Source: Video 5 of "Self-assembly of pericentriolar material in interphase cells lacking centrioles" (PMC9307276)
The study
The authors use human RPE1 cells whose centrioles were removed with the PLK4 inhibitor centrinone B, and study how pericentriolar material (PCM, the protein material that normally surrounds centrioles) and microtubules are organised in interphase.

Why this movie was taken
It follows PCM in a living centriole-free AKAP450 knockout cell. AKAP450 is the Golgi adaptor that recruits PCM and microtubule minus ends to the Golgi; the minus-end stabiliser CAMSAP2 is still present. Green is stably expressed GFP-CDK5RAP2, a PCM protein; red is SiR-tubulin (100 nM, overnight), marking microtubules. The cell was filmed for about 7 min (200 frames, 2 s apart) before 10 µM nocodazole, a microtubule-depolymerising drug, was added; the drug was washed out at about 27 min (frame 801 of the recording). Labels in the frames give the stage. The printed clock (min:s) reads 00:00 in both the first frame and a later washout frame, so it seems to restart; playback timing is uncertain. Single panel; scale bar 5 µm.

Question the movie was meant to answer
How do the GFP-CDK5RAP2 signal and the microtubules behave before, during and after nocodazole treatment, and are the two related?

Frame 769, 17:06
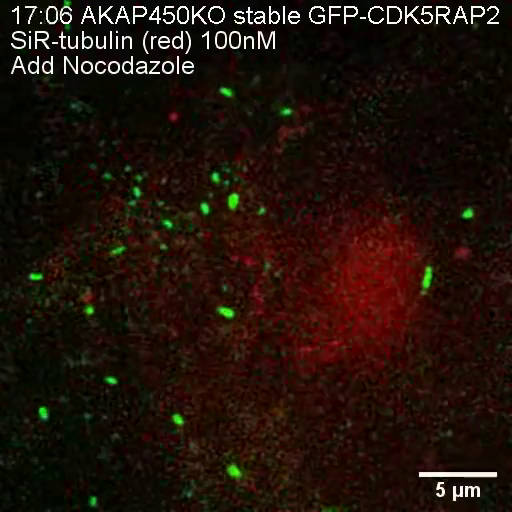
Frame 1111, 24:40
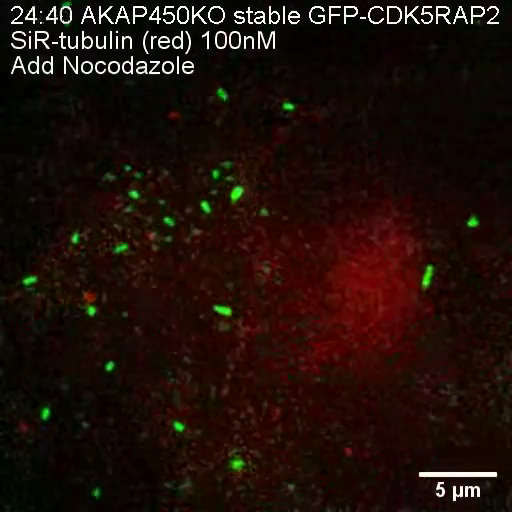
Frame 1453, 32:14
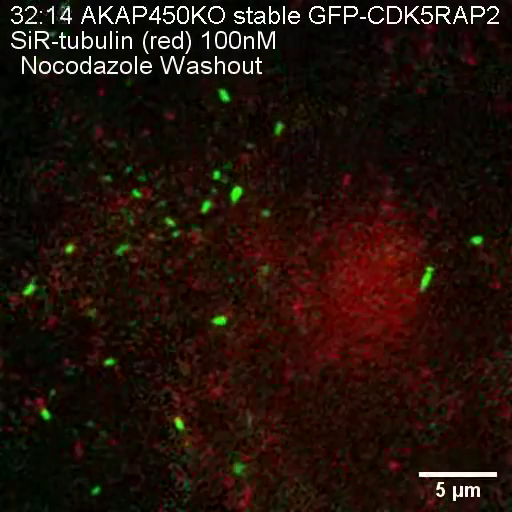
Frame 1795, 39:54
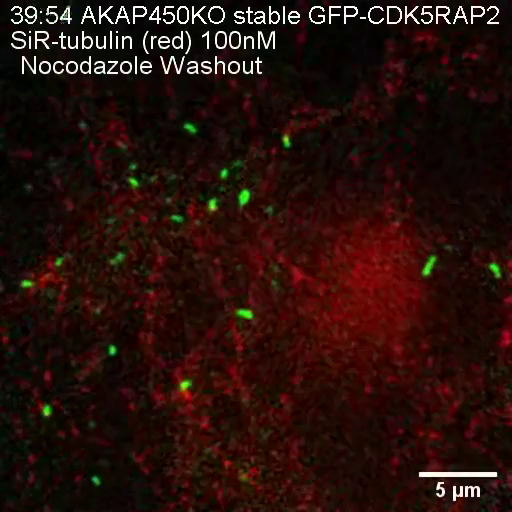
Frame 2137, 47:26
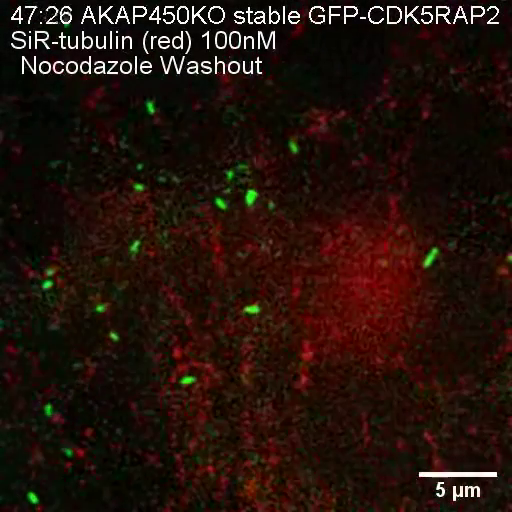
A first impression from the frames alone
Regrowth retraces an earlier microtubule path, and a PCM cluster jumps to that site before a fibre is visible. Seen: a bundle follows this curved path before drug, and a faint remnant lasts on it to about 24:40, then almost disappears. Just before 32:00 a parked cluster jumps about 1.8 µm in about 7 s and stops where the remnant lay. A several-micrometre fibre then becomes distinct on a similar course from about 33:34. Inference: a short, stabilised seed could preserve track position through depolymerisation and capture PCM, so polymer would organise PCM here and not the reverse. CAMSAP2 is present but unlabelled, and SiR-tubulin could itself protect the seed.

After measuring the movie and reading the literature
One centrosome-material clump hops onto a microtubule remnant
In one cell recovering from a microtubule-destroying drug, one parked clump of centrosome material hopped about 1.8 µm onto a faint tubulin remnant that had outlasted the drug, and a new fibre then appeared along the remnant's course, but about ten similar remnants with clumps nearby showed no such hop.

The main limits first. This is one jump in one cell. About 11 separate tubulin remnants had a parked PCM cluster within 2.6 µm, and only this one received a cluster at that time. Of three later large jumps, one landed on a remnant. No other movie I opened can test it: videos 3 and 7 lack clusters and video 2 lacks washout.

What is seen is clear enough. In nocodazole the clusters are still, with a median step of half a pixel and no step over 12 px between frames 801 and 1350. About five minutes after washout, between 31:54 and 32:00, one cluster moves 28 px, about 1.8 µm, and stops. It lands beside a forked red remnant of the old bundle. That landing site was the brightest red site at its distance in late drug, early washout and just before the jump. Red there rose to 17-19 before the cluster came, but only by 4-5 at the detected remnant peaks, and another remnant, at (116,201), brightened by 15 with no capture. Brightening thus does not predict capture. The fibre became distinct from frame 1481, about 50 s after the jump.

The retracing claim must be narrowed. The fibre lies 0.16 µm from the last drug-stage remnant trace but 0.5-0.7 µm from the pre-drug bundle, and local overlap with the pre-drug network is at chance. The field-wide overlap test failed its blue, green and nuclear controls. The path was chosen after seeing it.

The likeliest account is that a surviving microtubule piece became a track and dynein moved the cluster along it. Polymer, polarity, dynein and the cause of survival are untested here; CAMSAP2 is unlabelled and SiR-tubulin is a taxane. The cluster may also have nucleated the fibre, as the paper proposes for washout, or the landing may be chance.

The paper is closer than it first looked. In CAMSAP2-less cells it shows with motor-PAINT that minus-end-out microtubules outlast others in early nocodazole and can carry PCM. Transport of PCM on drug-resistant microtubules is therefore known from the same study. Its figure for this experiment describes complete depolymerisation, whereas averaged frames here show faint remnants. What is left is one washout case in which a remnant, a jump and a fibre share a place. Surviving stable microtubules and CAMSAP2 sites before regrowth are also known. I score it low: a real event of an ordinary kind, with the causal order unproved.

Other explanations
1. Coincidence, about 25%: clusters start to move as microtubules return anywhere and this one stopped by a remnant. For: 1 of 11 remnants, 1 of 3 later jumps, other red spots appearing at the same time, such as (346,178) at 45.6 in frames 1441-1480. Against: landing site top of 36 in three windows.
2. PCM-first, about 20% (the paper's reading of washout): the cluster nucleated a dim microtubule and was dragged with its minus end. For: the paper says clusters nucleate and move with minus ends; the fibre later starts at the cluster. Against: red at the landing site rose at (281,134) before the cluster arrived, though only weakly at the remnant peaks.
3. Red is not polymer (organelle, static background, codec), about 5%. For: static overlap also in blue and green; blue at remnant peaks is up to 12. Against: elongated, falls in drug, returns after washout; late distal contrast up to 30 in red against 7 in blue.
Cause of survival (CAMSAP2, stable lattice or SiR-tubulin) cannot be separated. Video 7 (CAMSAP2 present) kept more red fragments than video 3 (absent), high-pass 99.5% about 60-66 against 16, but that is 1 cell each with different scaling, shape and movement.

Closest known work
Nearest: PMC9307276 itself (opened): same process, PCM transported on drug-resistant microtubules; differs in being during drug addition and in CAMSAP2-less cells. Left as new: one case during washout with CAMSAP2 present, with a fibre afterwards following the remnant. PMC9998657 (opened by passages): stable acetylated microtubules survive nocodazole and Taxol pre-treatment prevents loss; no PCM, no regrowth in the passages read. PMC9239687 (opened by passages): CAMSAP2 condensates appear before polymer after washout in fixed HeLa; no PCM movement. PMC4943857 (abstract opening only): captured minus ends template new growth in fly oocytes. PMC10940162 (abstract opening only): CAMSAPs release microtubules from gamma-TuRC in vitro.

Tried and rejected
Field-wide ridge overlap: rejected, since blue, green and nuclear controls also scored. Automatic jumps at 721, 1406, 1461, 1596: identity swaps on viewing. Rule 'jumps land on remnants': 2 of 4 jumps including this one, not supported. Rule 'remnants capture nearby clusters': about 1 of 11, not supported. Rule 'brightening predicts capture': the strongest such brightening, at (116,201), had no capture. Exact retracing of the pre-drug bundle: not supported. CAMSAP2 comparison of videos 7 and 3: 1 cell each, suggestive only.

